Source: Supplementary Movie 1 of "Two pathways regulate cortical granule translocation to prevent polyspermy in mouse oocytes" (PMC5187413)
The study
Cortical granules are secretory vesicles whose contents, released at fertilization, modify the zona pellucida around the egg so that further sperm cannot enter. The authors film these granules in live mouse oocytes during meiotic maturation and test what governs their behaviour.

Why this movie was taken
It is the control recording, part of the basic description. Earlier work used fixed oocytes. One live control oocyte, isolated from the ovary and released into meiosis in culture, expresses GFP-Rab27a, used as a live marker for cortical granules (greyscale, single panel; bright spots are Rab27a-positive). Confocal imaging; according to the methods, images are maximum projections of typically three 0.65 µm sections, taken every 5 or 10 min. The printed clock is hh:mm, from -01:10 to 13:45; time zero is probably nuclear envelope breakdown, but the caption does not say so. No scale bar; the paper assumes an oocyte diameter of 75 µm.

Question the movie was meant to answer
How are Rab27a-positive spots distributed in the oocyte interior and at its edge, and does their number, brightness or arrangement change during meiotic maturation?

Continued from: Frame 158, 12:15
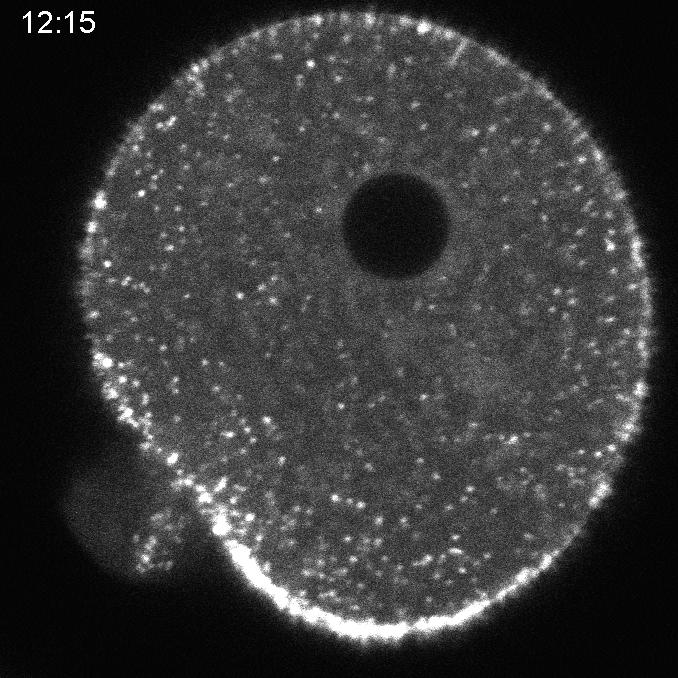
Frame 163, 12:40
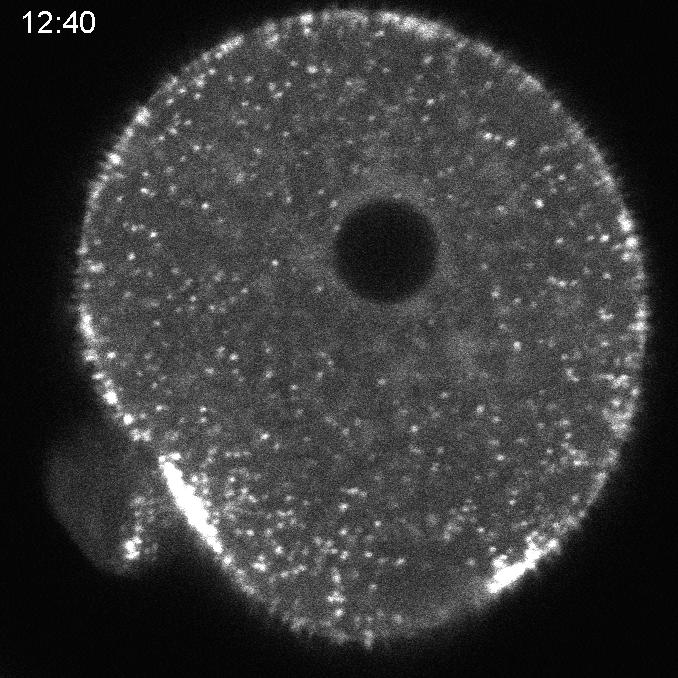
The oocyte is probably reopening a granule-poor cortical domain beside its polar body, as expected over a meiosis II spindle. The continuous Rab27a band turns patchy by 12:25, then by 12:30 its middle abruptly loses its bright signal. Two dense borders remain: a roughly 15 µm saturated strip against the polar body and a shorter one across the gap. Between them, about 35 µm of rim is dim but retains a few spots, and the pattern persists to 12:40. A smooth patch without granules under the far part of the gap could hold the spindle, which is unlabelled.

Because both borders look denser than before, granules may have been displaced sideways, though local exocytosis could also remove some. The speed also fits slow rotation carrying an existing domain into view; the unchanged round body argues against refocusing but not rotation. The band I read at 12:15 as granules spreading from the furrow may therefore have been this domain's dense border, cut lengthwise.

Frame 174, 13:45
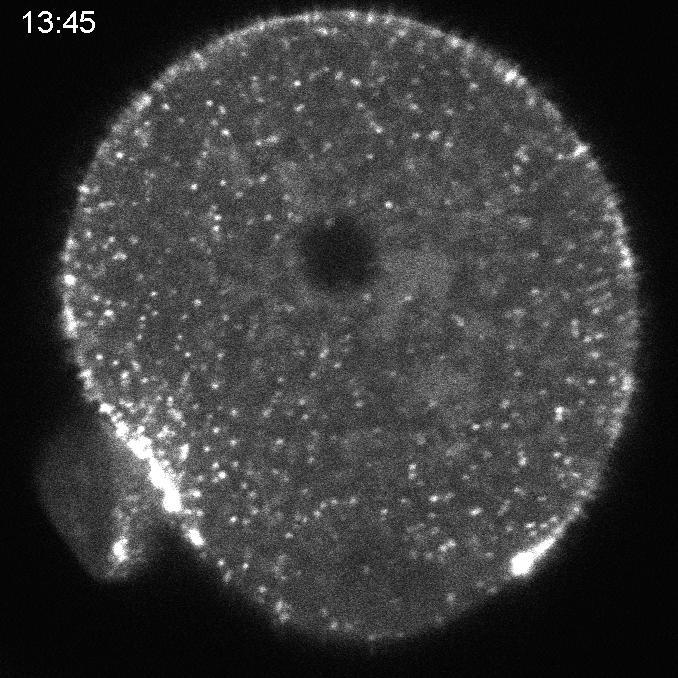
The oocyte probably ends the movie settling into a polarized state, with a lasting granule-poor cortex over a presumed meiosis II spindle. The gap seen at 12:40 persists for more than an hour and empties gradually: the few Rab27a spots along it thin out, as do those beneath its polar body side. Both borders recede, by about 7 µm beside the polar body and 3–4 µm on the opposite side, widening the gap to roughly 45 µm. The gap bulges gently, and a smooth, spot-poor zone lies below it, fitting a spindle, though none is labelled. A smaller, blurrier round body at the end means focus also shifted.

Granules remain dense at both borders. Beside the polar body the saturated strip halves, from about 14 to 7 µm, as granules extend farther from the gap and pile several micrometres inward, while the opposite border stays compact. Retreat in opposite directions argues against simple in-plane rotation and favours sideways displacement, the mechanism generally proposed for this second domain [PMC3228701], although exocytosis could still remove some.

The polar body keeps its single compact group of spots. Elsewhere the oocyte retains a beaded rim, and its interior now holds more distinct spots than at -01:10, so maturation redistributes this pool without exhausting it.

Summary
Rab27a marks cortical granules, which the oocyte positions beneath its membrane for release at fertilization. At -01:10, granules form an uneven rim and fill the cytoplasm around the intact nucleus. The nucleus breaks down near 00:00. By about 02:00 the interior has thinned while the rim has become bright and continuous. This fits outward transport, probably along actin, although no granule was followed.

A presumed spindle, seen only as a granule-poor zone with dark patches, leaves the centre from about 04:00 and nears the cortex. The rim beside it thins from about 06:00, and the gap reaches nearly 30% of the circumference by 10:15. Meanwhile interior spots increase slowly from about 04:30 and faster from about 08:15. Around 10:30–11:35 the oocyte turns, extrudes its polar body, masses granules at the division site and passes few into the polar body. A second granule-poor region, probably over the meiosis II spindle, appears by 12:30 and widens to roughly 45 µm by 13:45, with dense borders.

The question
The movie answers this well for arrangement, and for number and brightness as trends in one optical slab. In the layer just beneath the rim, spot density falls by more than half between -01:10 and about 01:50, then climbs back to its starting value by about 09:15. Deeper cytoplasm follows the same course with a later minimum, and ends well above its starting density. Edge signal rises by nearly half by about 01:50, stays steady until about 09:00, then loosens, with local gaps and saturated accumulations. Redistribution is therefore not a one-way emptying of the interior. Late brightness needs care, because the diffuse signal also rises by about a fifth after 10:00, perhaps from continued reporter expression. One oocyte, a thin slab that shifts, saturated patches and sparse sampling prevent absolute counts or tracks, and the movie does not test the mechanism.

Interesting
First, interior spots return hours before division, and the rise holds when equally focused frames are compared. An oocyte in the nocodazole movie of the same study also reaches a minimum and then recovers by about 07:20, so the return may not need spindle microtubules. I am fairly sure of the increase, unsure of its source. Photoconverting cortical Rab27a at 04:00 would distinguish granules detaching from the cortex from newly labelled vesicles.

Second, both gaps seem to open by sideways displacement. Rim features beyond one border of the first gap slide away from it at roughly 4 µm per hour, and both borders of the second recede in opposite directions. This could limit loss to the polar body. I am moderately confident, and redistribution is the mechanism favoured in mice, but release in the cleavage furrow is also reported [PMC3228701]. Fast volume imaging with an extracellular lectin to detect released contents, plus labelled chromosomes and actin, would test both.

Third, the polar body gathers its few Rab27a spots into one compact group from 11:55, still present at 13:45. They could be trapped granules, or vesicles gathered at a midbody remnant. The persistent group is clear but its identity is a guess; co-imaging a granule-content marker and a midbody protein would resolve it.

